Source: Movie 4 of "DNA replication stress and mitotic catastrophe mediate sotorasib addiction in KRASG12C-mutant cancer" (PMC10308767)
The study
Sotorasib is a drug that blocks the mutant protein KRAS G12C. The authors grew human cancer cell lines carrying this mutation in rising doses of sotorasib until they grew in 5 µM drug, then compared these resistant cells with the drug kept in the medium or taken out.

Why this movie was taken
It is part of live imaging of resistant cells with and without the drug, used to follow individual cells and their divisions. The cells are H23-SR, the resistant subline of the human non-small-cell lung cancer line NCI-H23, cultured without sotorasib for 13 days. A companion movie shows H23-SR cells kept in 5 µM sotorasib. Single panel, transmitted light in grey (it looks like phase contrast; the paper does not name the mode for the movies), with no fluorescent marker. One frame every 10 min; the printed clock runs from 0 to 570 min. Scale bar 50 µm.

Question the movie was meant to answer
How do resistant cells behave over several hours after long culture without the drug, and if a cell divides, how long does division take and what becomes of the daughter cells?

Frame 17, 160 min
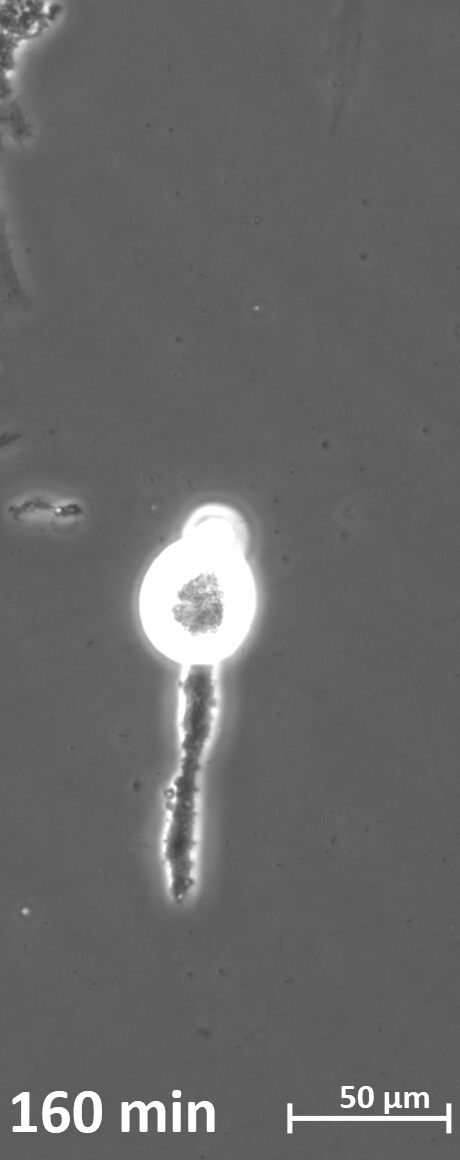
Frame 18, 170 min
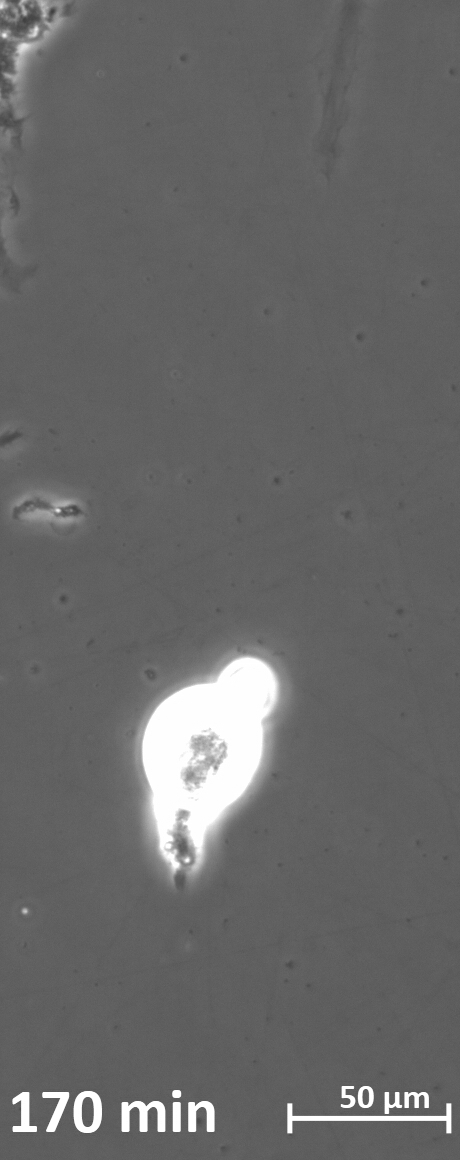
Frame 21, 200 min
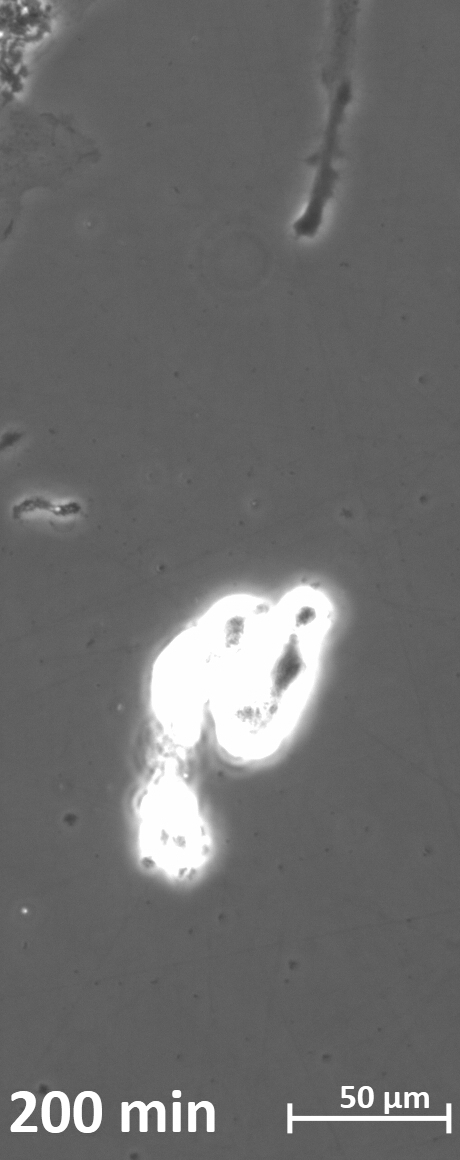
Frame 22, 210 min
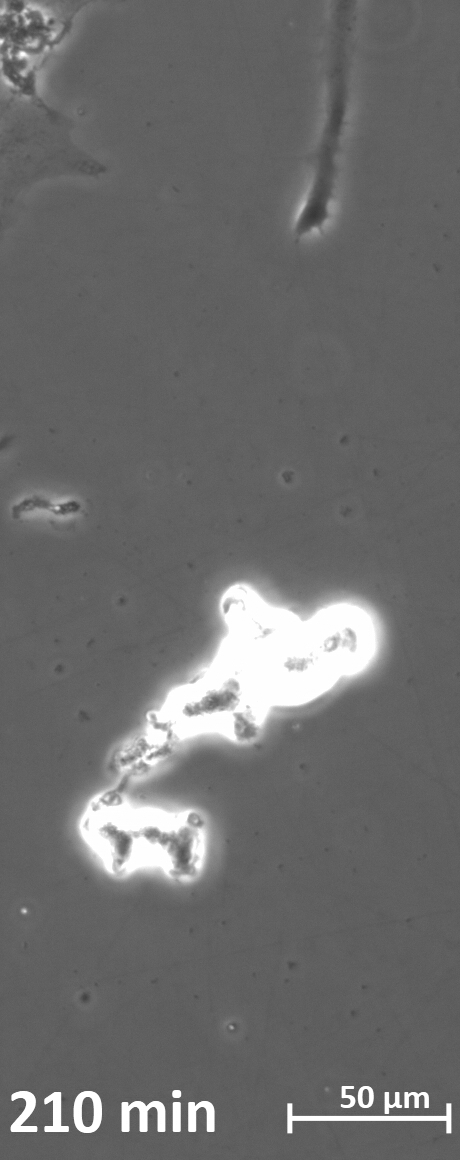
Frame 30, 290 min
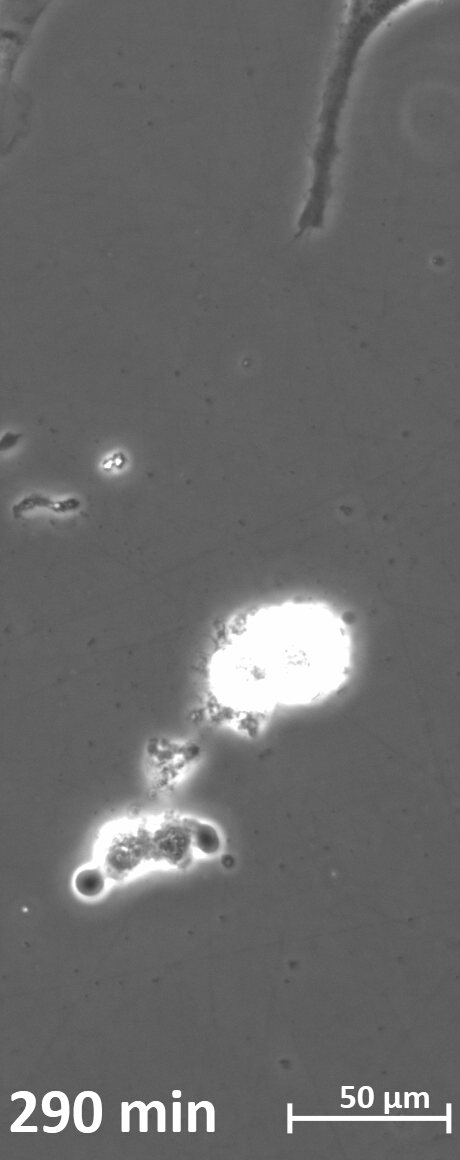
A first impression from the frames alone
A deep cleft opens and unfolds within 10 min, then a second, static waist fills in. Seen: at 200 min two large lobes lie side by side around a deep cleft. At 210 min they form one elongated mass with a lobe, a knob and notches. A different waist holds near 30 µm and has filled in by 290 min. Known: a committed cytokinetic furrow normally narrows in place. Inference: failed furrowing, perhaps multipolar, or cortical instability before death. The cleft may even be a fold made as the elongated, bent body of 190 min doubled back on itself, which would need no furrow at all.

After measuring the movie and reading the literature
A dying cancer cell divides irregularly, perhaps incompletely
One drug-resistant lung cancer cell taken off its drug stays round for about 100 minutes, shows a one-sided notch that is gone ten minutes later, and dies as a large mass beside a separated fragment; it looks like an irregular cell division, but whether the division failed cannot be shown without a DNA or membrane marker.

What cannot be tested comes first. This is one unlabelled cell at one frame per 10 min, with strong phase halo, and no other movie shows H23-SR cells off sotorasib. Chromosomes, spindle poles and a contractile ring are not visible, so failed cytokinesis is an inference.

What is seen is real. The cell rounds at 90 min, elongates at 170-190 min and has a one-sided cleft at 200 min. Its measured depth runs from about 10 to 19 µm with threshold, and the same measure gives a false 18 µm in the frame before, so the cleft is established by the image and only roughly by number. Drift is no more than 0.2 px. At 210 min there is a long mass with three notches of 5.5-8 µm. From 230 to 260 min a shallow waist of about 26-30 µm is present; by 270-290 min it is not found. A lower body separates, blebs near 290 min and swells by 340 min.

The timing suggests exit from mitosis: both H23-SR cells kept in drug cleft after a similar period of rounding (2 of 2). All five comparison divisions give two spreading daughters, whereas the upper mass here never resolves into two visible cells.

Two results count against calling it failed division. A MIA-SR cell off drug shows two lobes at 400 min, one elongated mass at 410 min and lobes again at 420 min, yet gives two daughters; the MIA-SR cell with drug also bends and re-compacts. Rapid loss of a cleft is thus compatible with success in 2 of 5 divisions. And although two grey patches stay 16-18 µm apart to the end, a looser count finds 1-3 patches in a single dying cell, so they do not prove two nuclei.

I therefore hold irregular mitotic exit followed by death at about 0.75, failed or regressed cytokinesis at 0.45, completed division with dead daughters pressed together at 0.25-0.3, and a mere fold or death-driven contraction at about 0.12 each. A third daughter, and sotorasib removal as the cause, are untested here.

The source paper reports abnormal mitosis, binucleated H23-SR cells and daughter death. Fig. S5, its H23-SR strip, could not be opened in two attempts. The nearest paper, PMC4444126, describes violent contraction at mitotic exit, defective furrows, regression and binucleation with labelled DNA. At most one further example is new, so interest is low.

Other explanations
Completed division, daughters rounded against each other and then dead (about 0.25-0.3, inside the mitotic-exit claim). For: lobes at 220-260 min each with a grey centre; 410 min comparison case. Against: no boundary is visible later, though halo saturation could hide it.
Fold of a bent body without a furrow (about 0.12). For: the body is about 74 µm long, tapered and curved at 190 min; one-sided cleft. In MIA-SR with drug, bending occurs at 80 min. Against: that bending belongs to a successful division. A fold and a division may both be happening.
Cortical contraction caused by death alone (about 0.13). For: debris sheds early, area falls, both masses die. Against: starts at the time expected for anaphase.
Lower body as tail-derived cytoplast rather than a third daughter: open. It lies where the beaded tail was, and has two dark granular clumps, not shown to be DNA.
Artefact: drift and repeats excluded; depth and filling-in are affected by halo and threshold.

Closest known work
PMC4444126 (opened in passages), nearest: HeLa cells in tumour treating fields contract violently at mitotic exit; some show defective furrow formation, regression and coalescence into one binucleated cell, and apoptosis follows. Same: sequence of shapes and death. Differs: trigger, cell line, labelled DNA, 240 s interval.
PMC6721694 (opened): heat-stressed cancer cells with cytokinesis failure, fusion and multipolar division. Same class, other trigger.
PMC9684561 (opened): drug-addicted MEK-inhibitor-resistant KRAS lung cells; no mitotic imaging in the passages found.
PMC5177604 (abstract only): unilateral furrows from local ECT2 targeting.
PMC7349700 (abstract only): unilateral furrows in multinucleate Dictyostelium.
Left as new: at most one unlabelled example in an H23-SR cell off sotorasib.

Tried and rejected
Drift and repeated frames as the cause: rejected. Prolonged mitosis in this cell: not supported, about 100-110 min against about 100-130 min in 2 H23-SR cells with drug. Neck finder: found the H23-SR left-cell cleft (18.4 µm; lobes 22.8, 25.9) but missed the clear right-cell cleft and most waists here, so its negatives do not count. Axis widths at frame 22 cut the tail neck and are not used. Hull depth gives a false 18 µm at frame 20. Grey-patch counting as proof of two nuclei: withdrawn. Cleft loss in one frame as proof of furrow regression: withdrawn after the 400-480 min comparison. In my first draft the failed-division claim was 0.7; it is lowered.

